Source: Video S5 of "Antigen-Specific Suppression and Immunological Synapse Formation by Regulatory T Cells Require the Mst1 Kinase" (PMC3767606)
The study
The authors compare Treg cells from normal mice and mice lacking Mst1, testing suppression of other T cells, contact with antigen-presenting dendritic cells (DCs), and movement in lymph node tissue.

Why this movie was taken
To watch Mst1-/- Treg cells and naive T cells, both carrying the OT-II receptor for an ovalbumin (OVA) peptide, beside DCs loaded with that peptide; a companion movie uses normal Treg cells. LPS-stimulated bone marrow DCs were injected under the skin of mice; a day later brachial lymph nodes were cut open and the T cells applied to the cut surface. Two-photon imaging, single panel. Green: DCs (CFSE). Red: naive T cells (dye CMTMR). Blue: Mst1-/- Treg cells (dye CMAC, inferred from colour). Orange or whitish granular signal is not identified by the paper. Z-stacks (2.5 µm steps) about every 20 s; printed clock runs 0 to 19 min 50 s. Scale bar 25 µm.

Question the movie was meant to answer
How do the red and blue cells each move, and how do they behave relative to the green cells over time?

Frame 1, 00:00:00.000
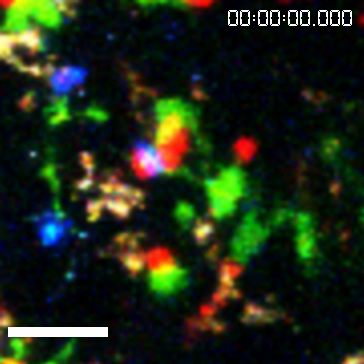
Dendritic cells (DCs) in this lymph node slice display ovalbumin peptide on MHC class II to two populations that can both recognise it: OT-II naive T cells and Mst1-/- OT-II Treg cells. In other work, crawling OT-II cells arrest on peptide-loaded DCs, and ICAM-1 on the DC stabilises some of those contacts without being needed for every arrest (PMC6682365). Treg cells can suppress by holding DCs through persistent LFA-1 adhesion (PMC10721146) and by stripping their costimulatory ligands through CTLA-4 (PMC9477731). Mst1 acts downstream of Rap1 in LFA-1 adhesion (PMC5376635), so the test is whether Treg cells lacking it can hold DCs and keep naive cells off.

Naive cells already have access to antigen. One CMTMR-labelled cell caps a rounded DC, another lies against the central DC with overlapping signal, a third, compact and round, sits close to a neighbouring DC, and a fourth lies at the tapered end of a fainter, separate DC. Two CMAC-labelled Treg cells lie next to thin DC processes rather than the bulky cell bodies. A third CMAC signal overlaps CMTMR beside the central cluster, probably a Treg cell and a naive cell touching, or stacked in depth. The unidentified granular material may be autofluorescent resident phagocytes. One frame shows proximity only; whether these contacts are stable or passing needs time.

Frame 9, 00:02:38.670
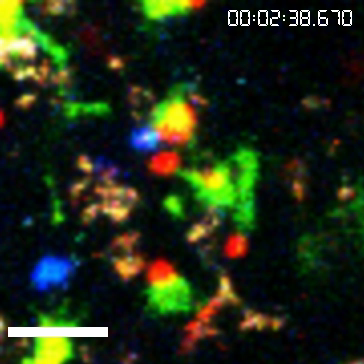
Naive T cells are gaining and keeping DC contact while the Treg cells beside them stay mobile. The naive cell that sat apart crept onto the neighbouring DC and now overlaps its body, probably beginning antigen-dependent arrest. The naive cell capping the rounded DC held on throughout, and another shifted further onto the central DC. The DCs move too: the fainter second DC met and overlapped the neighbouring one, then drew alongside it as a strip, with its tapered tail still ending on the naive cell it touched at the start.

The lower Treg cell barely moved for the first minute, then left the thin DC process, ending about 10 µm away, so Mst1 loss has not abolished its crawling. The upper one slid onto a DC process and then disappeared, probably out of the imaged depth. The central overlap has resolved into separate Treg and naive cells, supporting two cells rather than one, and these two are now parting: the naive cell rounded up, came away from the Treg cell and central DC by about 1 µm, and lies by a thin process of the neighbouring DC. The Treg cell still touches the central DC's edge, where the other naive cell remains. The lower Treg cell's departure would fit weak LFA-1 adhesion, since normal Treg cells are reported to cling to DCs unusually long (PMC10721146), but one cell cannot settle it.

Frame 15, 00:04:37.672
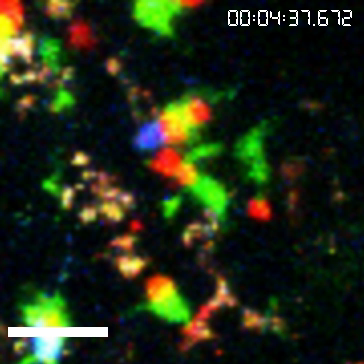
Naive T cells are staying with the DCs without being frozen in place, and Mst1-/- Treg cells are showing that they can crawl, find DCs and linger on them. The lower Treg cell travelled nearly 20 µm to the lower DC, reaching its edge after about a minute, skirting it, then overlapping its body; contact is likely, though stacking in depth could also give the overlap. Another Treg cell remains wedged against the central DC and its naive cell, so loss of Mst1 does not rule out contacts lasting minutes.

That Treg cell still has not cleared its DC: naive cells now lie on it at both ends, including one newly resolved on the far edge. On the neighbouring DC, the naive cell slid several micrometres to a narrow end and met the naive cell that had come away from the central Treg cell, correcting my suggestion of arrest. The second DC separated fully from its neighbour, and the naive cell at its tail moved about 11 µm the same way. The tail fell a few micrometres short of this cell for a time, yet a small CFSE-positive patch stayed on the cell, so it is probably following the DC or held by a fine tether. The capping cell kept its grip as its DC elongated.

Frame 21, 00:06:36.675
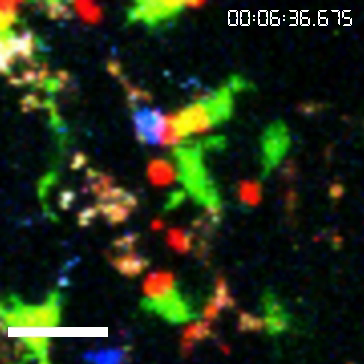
Contacts are now ending for both populations, and one DC loses its naive cells without any visible Treg interference. On the neighbouring DC, one naive cell slid along the body for about 40 s, then came off its lower end, finishing about 16 µm from its start. The other rounded up and is now separated by a narrow gap. No Treg cell touched this DC, so these look like serial, probing contacts rather than displacement, and my earlier picture of naive cells staying with their DCs was too general. It still fits the second DC: its tail met its trailing naive cell again by about 5:17 and the cell kept pace with it, with a gap of 2-3 µm opening only at the end.

The lower Mst1-/- Treg cell cleared its DC's body within about 40 s and crawled on, so that encounter was brief. The central Treg cell still holds its place, but overlaps the naive cell lying between it and the DC, so it may be gripping that T cell as much as the DC. Naive cells remain on the central DC as it extends away from the Treg cell. The capping cell also persists, though with less overlap.

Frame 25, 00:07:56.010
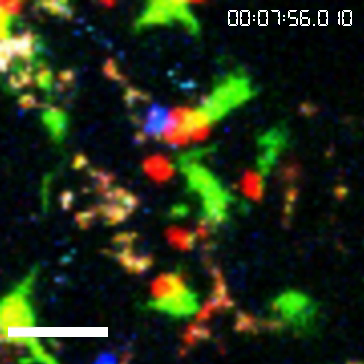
Contacts are being made and dropped on a sub-minute scale at some DCs while others persist. The rounded naive cell beside the neighbouring DC closed its gap within 20 s, touched, then parted again without a Treg cell reaching it, so the separation I noted was a pause in repeated probing. The naive cell below swung about 5 µm toward that DC's lower end and back. By contrast, the naive cell trailing the second DC regained its tapered tail within 20 s and has stayed against it since. It has now kept company with this DC, apart from short gaps, since the movie began, so the DC is probably being followed or is towing it. The capping cell's overlap has grown again as its DC reshaped.

The central Mst1-/- Treg cell moved only 2–3 µm and still overlaps a naive cell, while the DC's body lies on that cell's far side. This strengthens the case that the Treg cell is mainly held by its T cell neighbour. Two naive lobes are now more exposed as the DC extends away, but they remain attached at its near end. The lower Treg cell is partly out of view, so its slower displacement cannot be called arrest.

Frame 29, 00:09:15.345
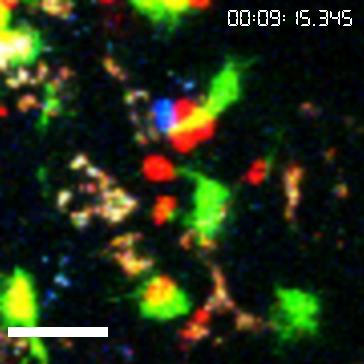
The neighbouring DC is now making contact itself, by extending a process to a naive cell that hardly moves. It broadened, then put out a thin arm that met the rounded naive cell by 8:55 and was still touching it 20 s later. The naive cell below crawled about 8 µm, elongating onto a small CFSE-positive piece, probably a DC process or fragment, and now overlaps it. The capping cell overlaps its DC almost completely. At the tapered tail, the naive cell crept 3-4 µm with the second DC and keeps touching it as the DC fades, retracting or leaving the imaged depth.

The central DC's overlap with its naive cells has lengthened into a band reaching the Mst1-/- Treg cell, which has flattened along that interface. My view that mainly the T cell neighbour holds it is therefore less secure: it may touch the DC too, though stacking remains possible. Either way, it has not displaced the naive cells. The lower Treg cell left view within 20 s.

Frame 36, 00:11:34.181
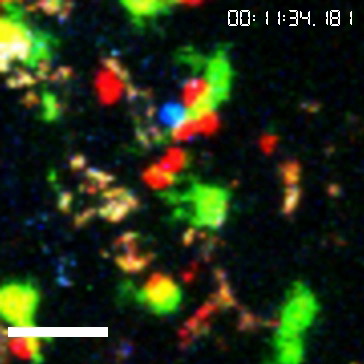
The central Mst1-/- Treg cell is exchanging partners without leaving the DC cluster. Its upper naive neighbour slid about 5 µm along the DC's flank; the Treg cell hardly followed, but rounded up, overlapped the lower naive cell from about 10:35, and now abuts the DC's near end too. This weakens my idea that the upper naive cell held it in place, and makes direct DC contact more likely, though stacking remains possible. Both naive cells on that DC persist, so there is still no visible displacement.

At the neighbouring DC, the lower naive cell crawled up to its rounded companion, met it by 9:55, and stayed joined or stacked with it until two lobes separated again. The DC's arm reached this pair repeatedly, then broadened into ragged processes that still touch the lower lobe. Shared probing of one DC probably brought the T cells together.

The second DC and its trailing naive cell stayed together until about 10:15, after the cell had moved some 27 µm from its starting place. Both then faded, so how this long association ended was not imaged.

Another naive cell rose into view and travelled about 15 µm in two minutes beside a granular strand, showing that unengaged cells still migrate quickly.

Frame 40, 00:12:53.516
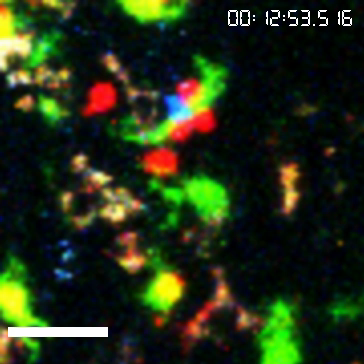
The Mst1-/- Treg cell is now settling into the central DC-naive cell interface instead of just abutting it. By 12:13 it had stretched along the DC, and its CMAC signal still overlaps CFSE there while it touches naive cells on both sides. This strengthens direct DC contact, though stacking remains possible. The naive cells have not been pushed off, so sharing still describes the cluster better than displacement.

The DC appears to be sending a process beyond the Treg cell, recognisable by 12:13 and now reaching over 10 µm along the granular strand and thickening; part of it may have risen into the imaged depth.

At the neighbouring DC, the two naive lobes merged by 12:13, probably through stacking or one leaving the depth. The remaining mass shifted about 3 µm away, opening a narrow gap from the DC's ragged processes.

The fast naive cell moved only 3-4 µm, mostly in the first 40 s, then rounded up before extending a small projection. With no visible DC contact, slowing alone does not show antigen-driven arrest.

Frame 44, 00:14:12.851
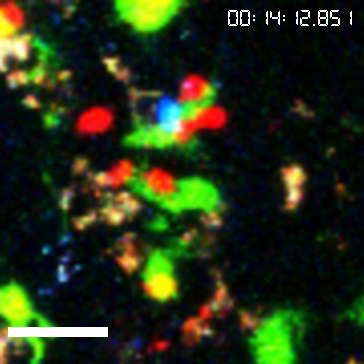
The neighbouring DC has re-engaged the naive T cells that had pulled away. It bridged the gap with an arm by 13:13. The naive mass then stretched into an arch and resolved into two rounded cells by 13:53. One moved onto the DC, about 5 µm from the mass's earlier position, while the other ended roughly 10 µm from it beside the arm's tip. Two lobes were seen before, so stacked cells separating is likelier than division or a naive cell leaving the depth.

At the central DC, the Mst1-/- Treg cell overlapped CFSE and both naive neighbours more extensively until 13:53, then drew back 2-3 µm, still touching the DC's near end and the lower naive cell. "Settling in" was therefore premature: this looks like repeated adjustment of a lasting association. The DC's far end shortened or left the depth, yet the naive cells stayed.

The formerly fast naive cell moved about 6 µm within 40 s, then paused near the DC process without clear contact, consistent with stop-and-go migration.

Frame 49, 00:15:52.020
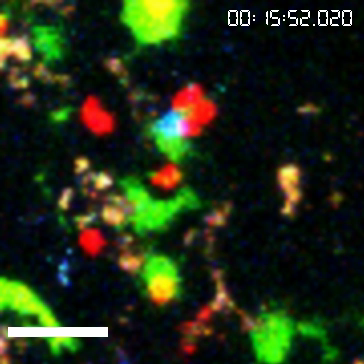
Dendritic cell reshaping is now changing who touches whom more than Treg movement is. As the central DC withdrew its process beneath the granular strand and lost most of the CFSE band between its two naive cells, those cells came together. The Mst1-/- Treg cell shifted only 2-3 µm, still overlapping CFSE and the lower naive cell, but now lies between them and most of the visible DC. This is the closest arrangement yet to shielding, though DC retraction or depth change explains it as well as active displacement, and slight CFSE overlap remains beside the naive pair.

The neighbouring DC lost both naive partners without Treg contact. One crawled about 18 µm past the granular material, roughly 11 µm/min, alternately stretching and rounding. The other moved only about 2 µm while the DC body drew away, opening a gap by 15:32, and then formed a cup beneath it; residual CFSE overlap could mark a fine tether or a membrane fragment. The capping cell held on.

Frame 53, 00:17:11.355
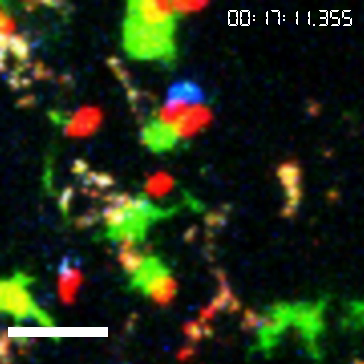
The Mst1-/- Treg cell has let go of the central DC while keeping hold of a naive neighbour. It overlapped CFSE until 16:11, lost that overlap by 16:31, then worked round the naive pair, finishing about 8 µm away on the side facing away from the DC. The DC compacted, and both naive cells now meet it directly with broader overlap. The near-shielding I noted was therefore transient, and T cell contact outlasted visible DC contact. Weak LFA-1 adhesion could explain this release, but so could normal Treg scanning or DC retraction.

At the neighbouring DC, the rounded naive cell regained contact from 16:11 to 16:51, then lost it again as the DC body drew away, leaving a thin arm nearby. Its former partner crawled about 12 µm and met small CMAC-positive pieces. Such pieces have lain in that place since the start, so they are probably debris and this is not evidence of a naive cell meeting a Treg cell. The naive cell near the granular strand repeatedly touched a slender DC process. The capping cell persists.

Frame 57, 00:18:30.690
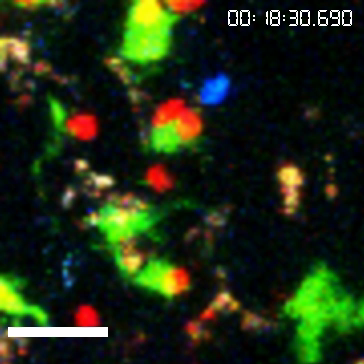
The Mst1-/- Treg cell has now left the cluster altogether, while both naive cells stay on the antigen-bearing DC. It slid over the naive pair, kept only a corner contact by 18:10, and then opened a gap of about 2-3 µm by 18:30, about 8 µm from its start. The naive pair wraps the compact DC's near side with overlapping signal. The Treg cell's T cell contact therefore outlasted its DC contact by only about two minutes. Its long association left these two naive cells in place; the naive cell that came away from it in the first three minutes is the only one it lost, and nothing shows the Treg cell caused that. Weak adhesion would fit, but so would ordinary disengagement.

The naive cell touching the CMAC-positive pieces left within 20 s and crawled about 8 µm by 17:51, then slowed. The pieces stayed put and scattered, as debris would.

DCs keep probing: a hair-thin process briefly reached the rounded naive cell near 17:51, and the process by the granular strand thickened against its naive neighbour. The capping cell shifted about 4 µm with its DC, still attached.

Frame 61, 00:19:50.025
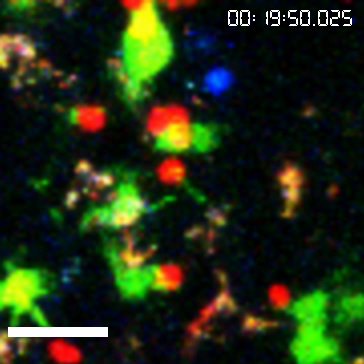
Naive T cells remain engaged with DCs after the Mst1-/- Treg cell has gone. The lower naive cell of the pair now overlaps the central DC broadly from 19:10, and the DC has spread out on its far side, as though reshaping beneath or around it. The Treg cell moved only 2-3 µm and rounded up; its gap from the pair widened to about 7 µm, partly because the pair shifted away.

Contacts elsewhere are mixed. A thin DC process touched the rounded naive cell around 19:10. Near the granular strand, another process dwindled to a small CFSE-positive piece still against its naive neighbour, probably a tip or transferred membrane. A newly visible naive cell came up beside the large lower DC, while another crawled over 10 µm. The capping cell still holds on.

Across the movie, Mst1-/- Treg cells crawl, visit DCs and can stay for minutes, but none visibly excludes naive cells for long. Whether this reflects Mst1 loss needs the normal-Treg movie.

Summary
Dendritic cells (DCs) offer OVA peptide on MHC class II to naive OT-II T cells and Mst1-/- OT-II Treg cells. Who holds which DC depends on T cell crawling, adhesion and DC reshaping. Naive cells already touched DCs at 0:00. One kept its DC throughout, and another travelled some 27 µm behind a moving DC, with short gaps, until both faded after 10:15. Others probed a neighbouring DC, coming off by 6:36, regaining contact around 9:00 and 13:13–13:53, and losing it by 15:32 without visible Treg contact with that DC. DC arms made or broke many of these contacts.

Mst1-/- Treg cells also crawled: one left a thin DC process by 2:38, visited the lower DC around 4:37 and moved on by 6:36. Another stayed in the central cluster for about 18 minutes. One naive cell parted from it by 2:38 and went to the neighbouring DC, cause unknown. It overlapped DC signal more from about 12:13, lay between its naive neighbours and most of the DC at 15:52, lost DC overlap by 16:31 and left the cluster by 18:30. Both naive cells remained on that DC at 19:50.

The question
The movie answers the descriptive question partly. Naive cells range from sustained attachment (the capping cell, 0:00–19:50; the trailing cell, 0:00–10:15) through repeated probing (6:36–16:51) to stop-and-go crawling, at about 11 µm/min in one cell near 15:00. Mst1-/- Treg cells make brief DC visits (4:37–6:36) or stay for minutes in a DC-naive cell cluster (0:00–18:10). Naive cells lay against a DC in 70% of sightings, where random placement gives 42%; Treg cells did so in 48%, against 43%. These sightings repeat few cells and miss strongly overlapped ones. None of the Treg cells visibly keeps naive cells off a DC for long; 15:52 is the closest to shielding.

In the normal-Treg movie both populations lie against DCs more than twice as often as random placement predicts, but that is one field with fewer DCs. Its legend also gives CMTMR to Treg cells of both genotypes and CMAC to naive cells, the reverse of the scheme used here; if that held here, the identities would swap. Overlap may be stacking in depth. Whether Mst1 loss causes weak exclusion needs many fields and settled labels.

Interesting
1. The central Treg cell kept touching naive cells until about 18:10, after losing DC overlap by 16:31. Direct Treg-naive cell adhesion could hold it in clusters, although its first naive partner parted early. Confidence is moderate for the sequence, low for the mechanism. Test with three-dimensional contact tracking, LFA-1 blockade, and normal Treg cells.

2. Two naive cells kept their DCs while the DCs moved: the capping cell shifted only several micrometres as its DC passed from one side of it to the other (0:00, 15:52, 19:50), and the trailing cell followed a DC's tail. In other work nearly all OT-II contacts with such peptide-loaded DCs last over 5 minutes (PMC6682365), so durable synapses are plausible. Confidence is high for persistent association, moderate for a synapse. Test with calcium and actin reporters, and DCs without peptide.

3. A small CFSE-positive piece remains against the naive cell near the granular strand at 19:50, after a DC process dwindled there. The naive cell may have taken DC membrane, or a thin tether may persist. Confidence is low. Test with a DC membrane reporter, finer z-steps, and flow cytometry for transferred MHC class II.

